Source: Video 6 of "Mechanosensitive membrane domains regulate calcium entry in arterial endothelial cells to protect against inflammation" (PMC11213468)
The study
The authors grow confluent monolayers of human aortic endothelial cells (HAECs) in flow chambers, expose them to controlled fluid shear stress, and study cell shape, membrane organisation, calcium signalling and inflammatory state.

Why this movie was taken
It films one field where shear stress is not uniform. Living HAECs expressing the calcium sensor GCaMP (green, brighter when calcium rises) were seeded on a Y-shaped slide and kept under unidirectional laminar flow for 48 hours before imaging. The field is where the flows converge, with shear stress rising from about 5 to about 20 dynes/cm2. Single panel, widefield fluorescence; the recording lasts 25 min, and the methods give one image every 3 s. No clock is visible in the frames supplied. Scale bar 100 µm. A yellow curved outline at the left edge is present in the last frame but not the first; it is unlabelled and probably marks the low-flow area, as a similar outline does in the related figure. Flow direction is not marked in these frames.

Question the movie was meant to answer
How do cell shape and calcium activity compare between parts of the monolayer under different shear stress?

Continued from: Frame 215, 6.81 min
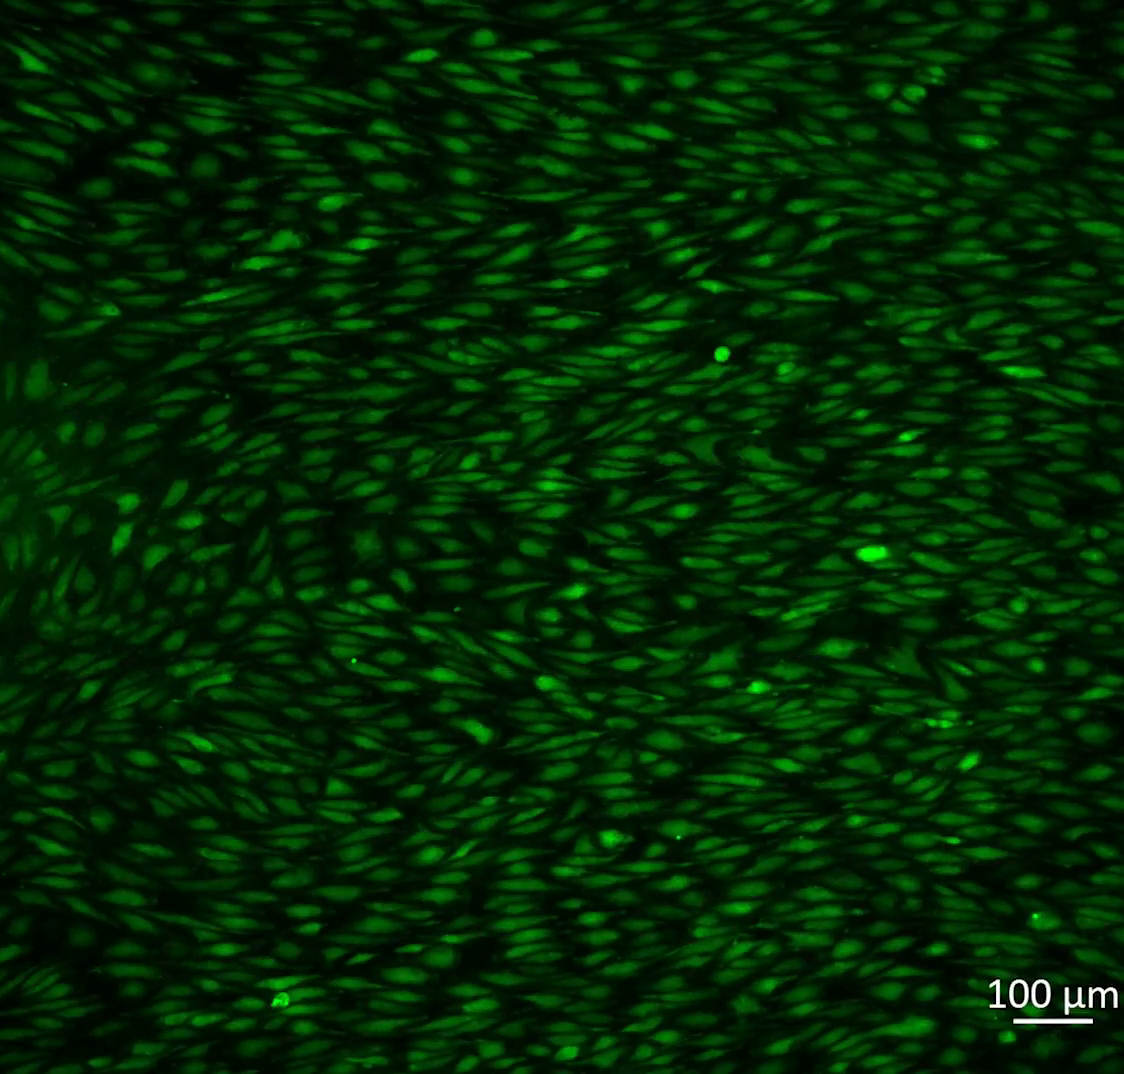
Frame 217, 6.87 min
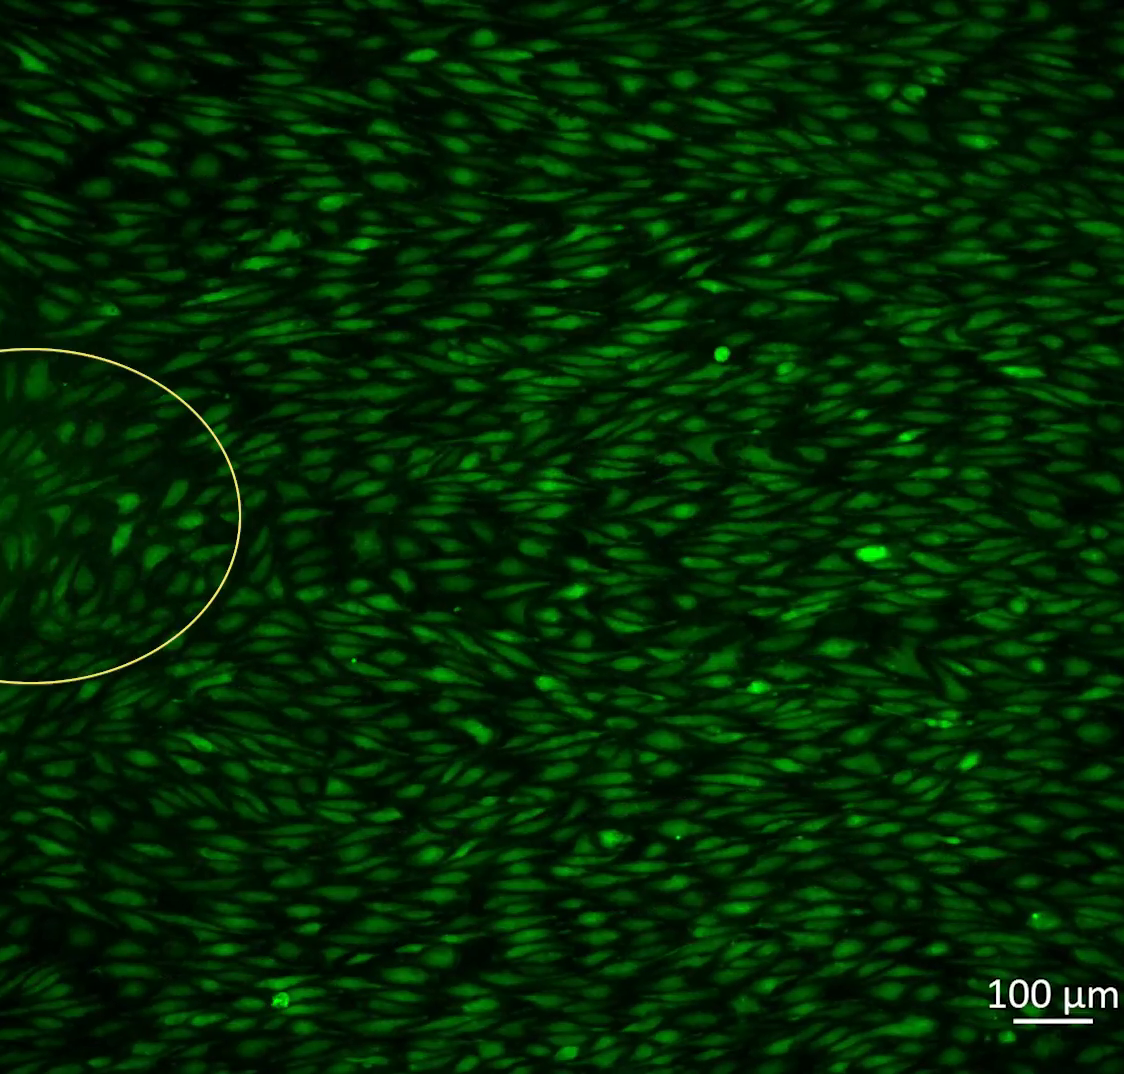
The endothelial cells keep steady whole-cell calcium and shape across this single step to the next recorded image: the bright pair in the pocket, the brightest downstream cell and their dim neighbours hold the same GCaMP signal. Small signals are not absent, however. A few new spots light the thin ends of aligned cells, while the pocket shows none.

The low-flow outline encloses the pocket shaded earlier and sets up a fair comparison. It holds only about a twentieth of the sheet, some 55 of about 1,080 cells that can be separated, so a few flashes inside would mean a much higher rate per cell than the same number outside. It is also not a clean biological border, since crosswise, triangular and blunt cells continue just beyond its tip. If local calcium follows shear, or each cell's degree of adaptation to it, these poorly aligned cells should signal less than the spindles farther downstream; if disorder drives it, they should signal more.

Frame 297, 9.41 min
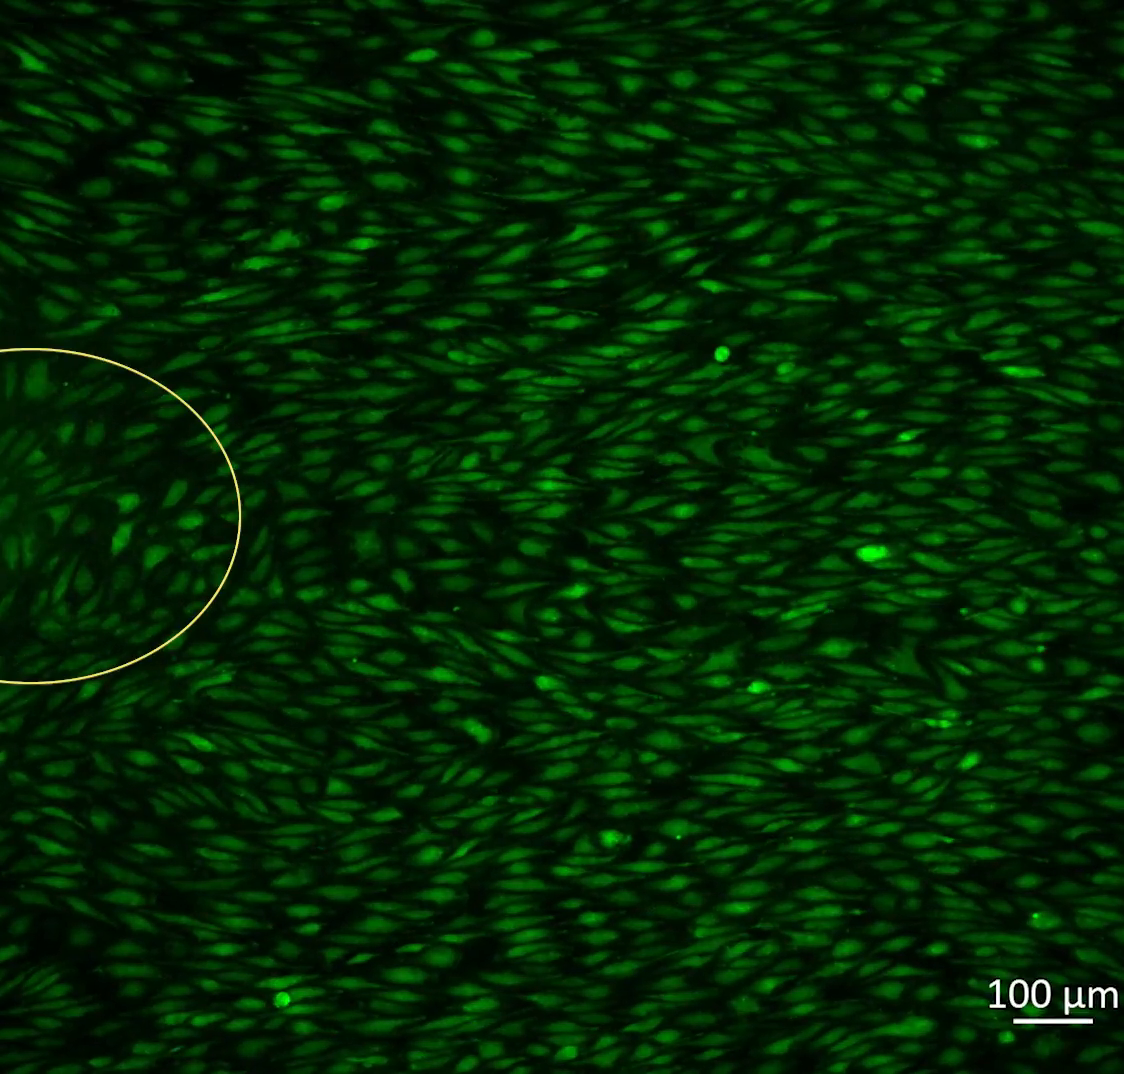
The high-flow endothelial cells flash repeatedly at their ends. Some 80 brief local GCaMP rises appear in this interval, about six in each recorded image, and none lies in the low-flow pocket, where about four would be expected if cells signalled equally. Most last one image, so less than about 30 s. They occur on thin processes whose cell body lies upstream, which suggests the downstream tip of a cell, and some sites light more than once. Just outside the pocket's upper edge, one such tip flares and is dark again in the next image.

Whole cells stay near resting calcium, and no wave passes between neighbours, so the signal remains local. In other work, shear releases ATP at caveolae-rich regions, where P2X4 admits calcium (PMC6297820); that would fit a rise confined to one end, but the source here is untested. Debris caught on tips could explain some single spots, though not repeated flashes at one place so easily.

One cell far below and downstream of the pocket changes shape. It was already round and bright, with lobes that now draw together into a compact disc, while its neighbours stay flat and dim. It is probably loosely attached, dying or in division. Its thickness makes its brightness a poor measure of calcium.

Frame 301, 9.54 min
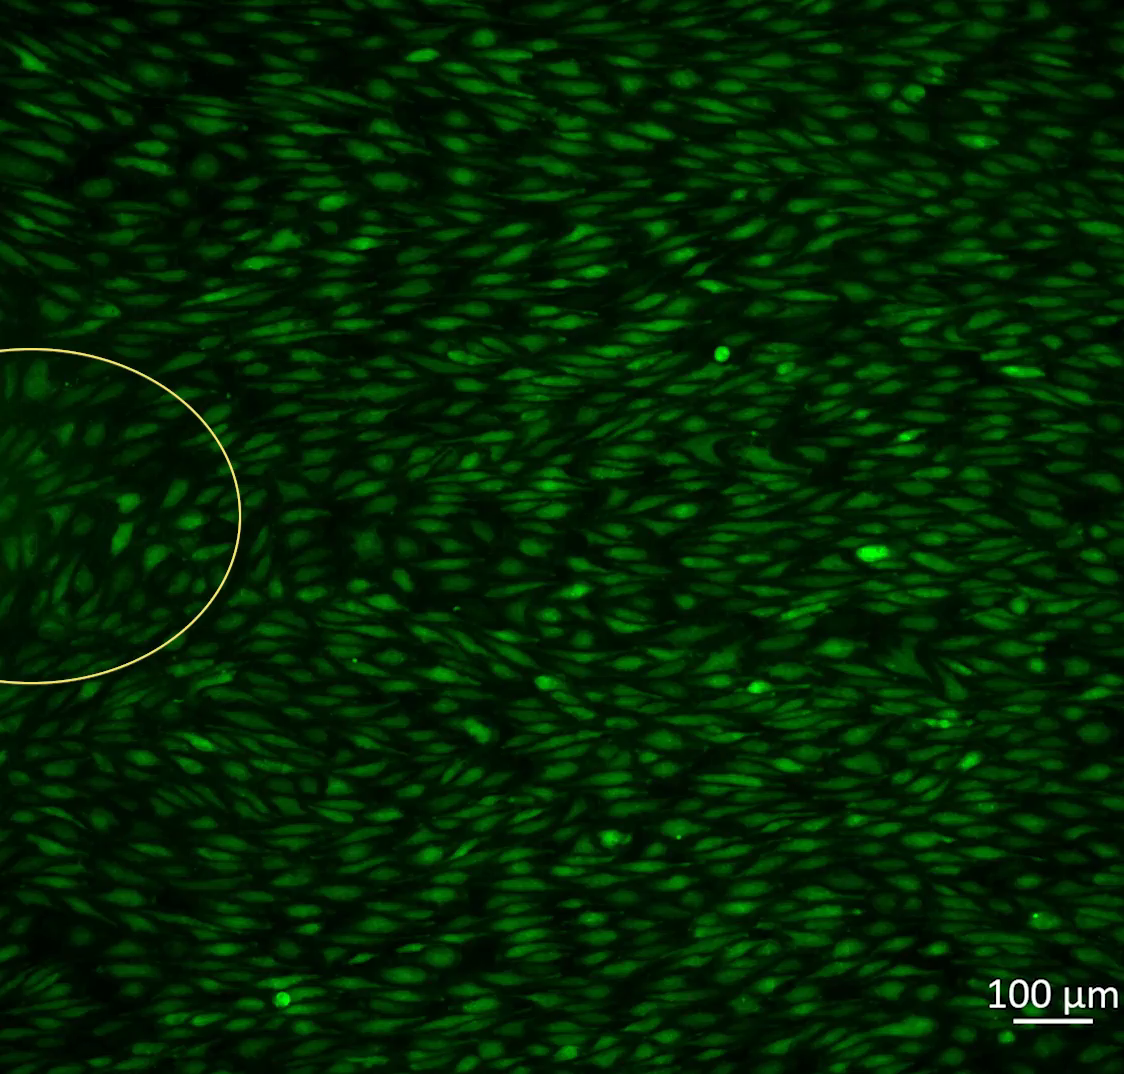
The endothelial cells continue to signal only at their ends across this step between recorded images. Several bright spots at the tips of high-flow cells vanish while the cell bodies keep their shape and GCaMP signal, as expected when brief local calcium rises end; no whole cell flashes, no wave passes between neighbours and the pocket stays dark. Debris swept off by the flow would look similar in any one case, so the evidence rests on tips that light again.

GCaMP drops by nearly 2% across the whole sheet at once, but the brightest downstream cell, the pocket's bright pair and their dim neighbours keep their rank order. Cells signalling independently would be unlikely to lower calcium together like this, so it is probably a step in the video's compression rather than biology.

The cell that drew in its lobes remains a compact disc, so its shape is not a momentary flicker, though dying, loosening and division still cannot be told apart.

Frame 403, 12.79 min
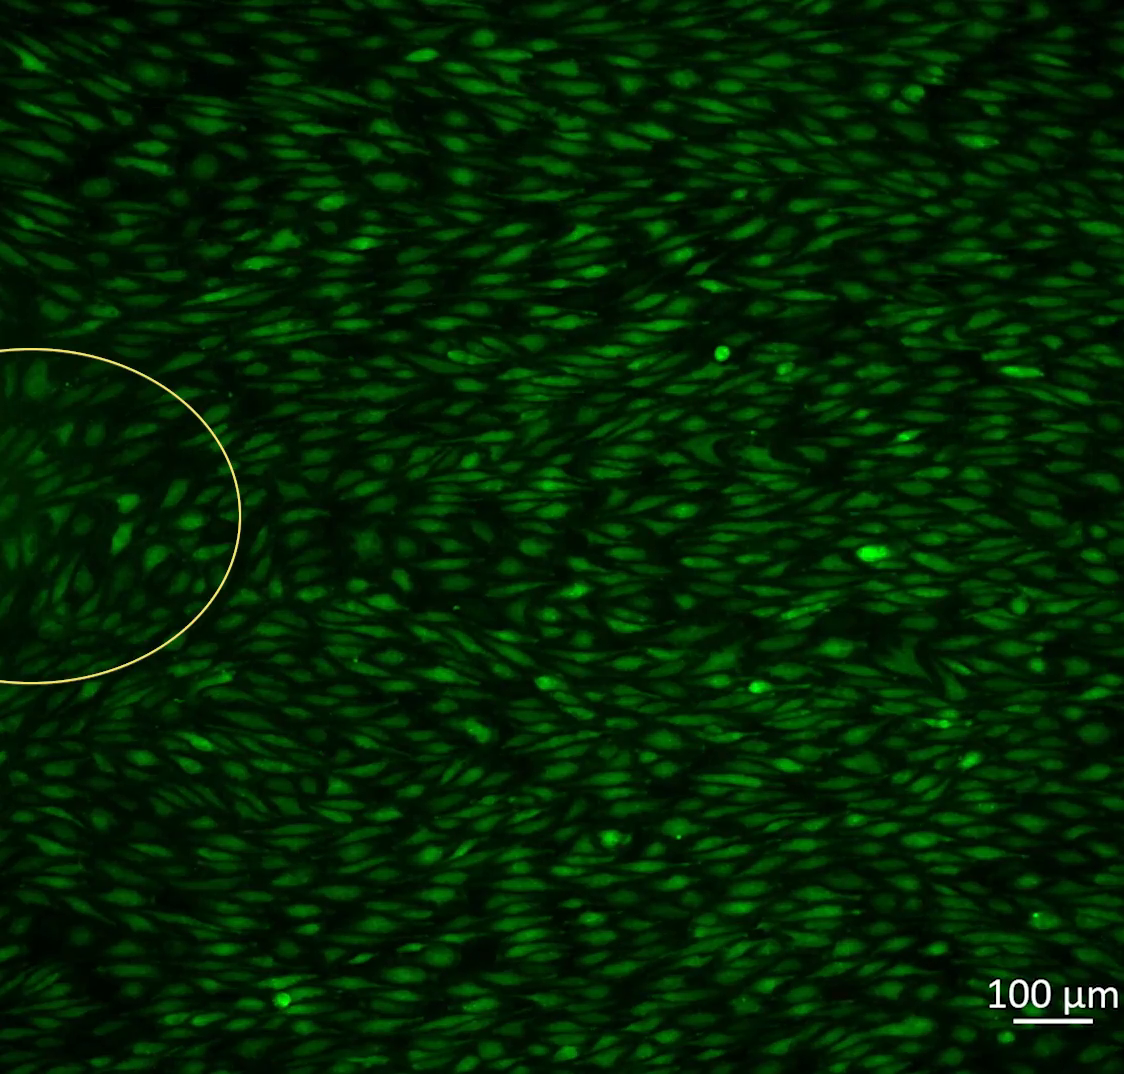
The high-flow cells keep flashing at their tips while whole-cell calcium stays near rest. About 50 local GCaMP rises appear in this interval, roughly three per recorded image, half the earlier rate. The low-flow pocket shows at most one faint, thin mark. Several tips light again after dark images: the one just outside the pocket's upper edge flares three more times, and a long, thin process among the high-flow cells lights along about 40 µm and goes dark in the next image.

Repeated flashes at one place favour local calcium entry over passing debris. Their scarcity in the pocket also argues against my idea that poorly aligned cells signal more often. In other work, endothelial calcium responds strongly when flow starts and then settles under steady shear; after 48 hours, these cells seem to have settled into brief, local signals rather than silence. The slowing is not explained by the sensor, which dims only a few per cent.

The brightest downstream cell and the small rounded cell upstream of it keep their signal for many minutes, so they are not in an ordinary transient. The compact, rounded cell has not respread or visibly divided, so its fate remains open.

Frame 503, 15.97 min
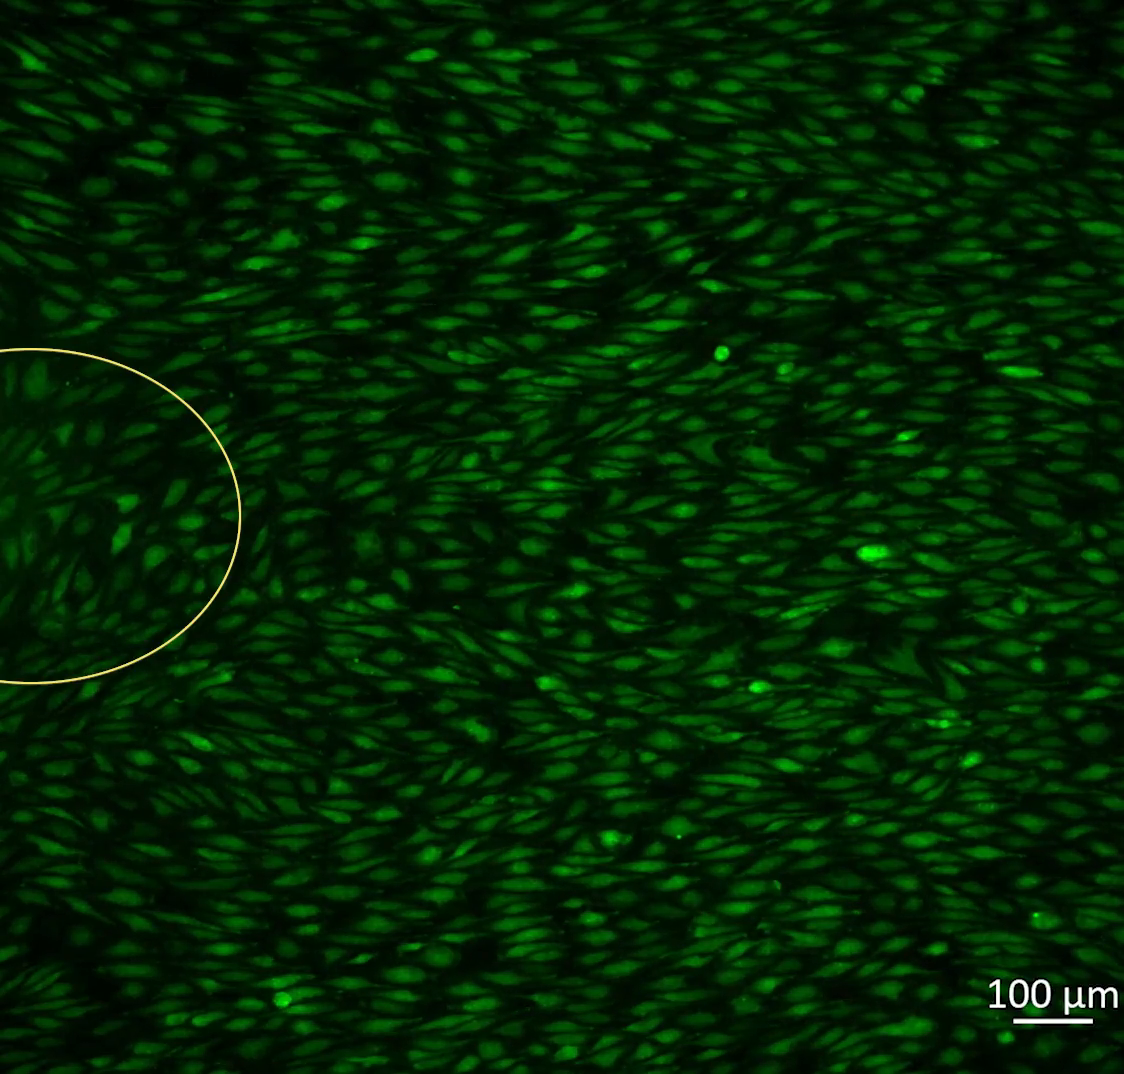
The endothelial cells hold resting whole-cell calcium and stable shape, while brief signals continue at the ends of high-flow cells. About 27 appear in this interval, fewer than two per recorded image, and none lies in the low-flow pocket. The tip just outside the pocket's upper edge lights twice more, so one cell end has now signalled repeatedly over several minutes. The small curved fragment newly seen among the high-flow cells caps the downstream end of a cell for a single image, which fits a local rise in that end as well as it fits passing debris.

Signals this local need not raise calcium throughout the cell. In other work, caveolae-rich regions release ATP under shear and start calcium entry there (PMC6297820), and sustained shear also activates eNOS through several kinases, including Akt (PMC6562810). Near-resting cell bodies are therefore compatible with cells that still sense flow, and a downstream end could have its own calcium supply.

The rounded cell far below the pocket stays compact and has neither respread nor visibly divided.

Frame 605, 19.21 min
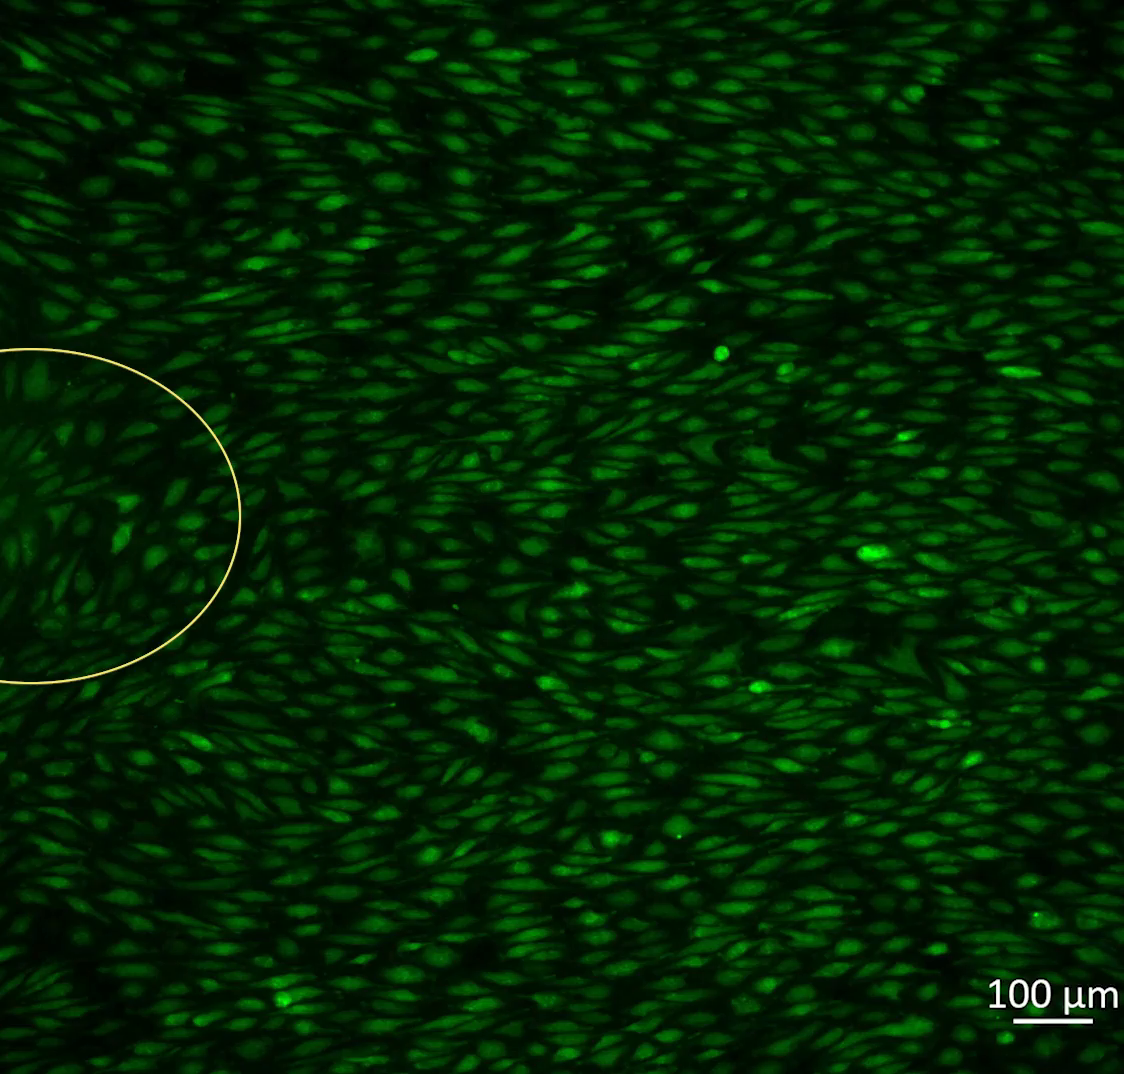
The endothelial cells keep resting whole-cell calcium and stable shapes in both zones, and high-flow cells still flash at their ends, now only about once per recorded image. Each flash is much smaller than a cell and usually gone in the next image; none appears in the low-flow pocket. One strong flash, near the top of the field, fills the tapered end of a spindle while the rest of the cell stays dim, and a process just below the brightest cell also lights.

These are more than drifting specks. In other work, shear releases ATP at caveolae-rich regions, which can open P2X4 and let calcium in locally (PMC6297820). Repeated flashes at the same downstream tips, seen earlier at the pocket's edge, fit such local entry, although nothing in this movie identifies the channel. The pocket is only about a twentieth of the sheet, but over the whole live recording so far about ten of the roughly 190 flashes would be expected there, far more than the single faint mark seen.

The cell that drew in its lobes now looks less evenly disc-shaped, but has not clearly respread or divided.

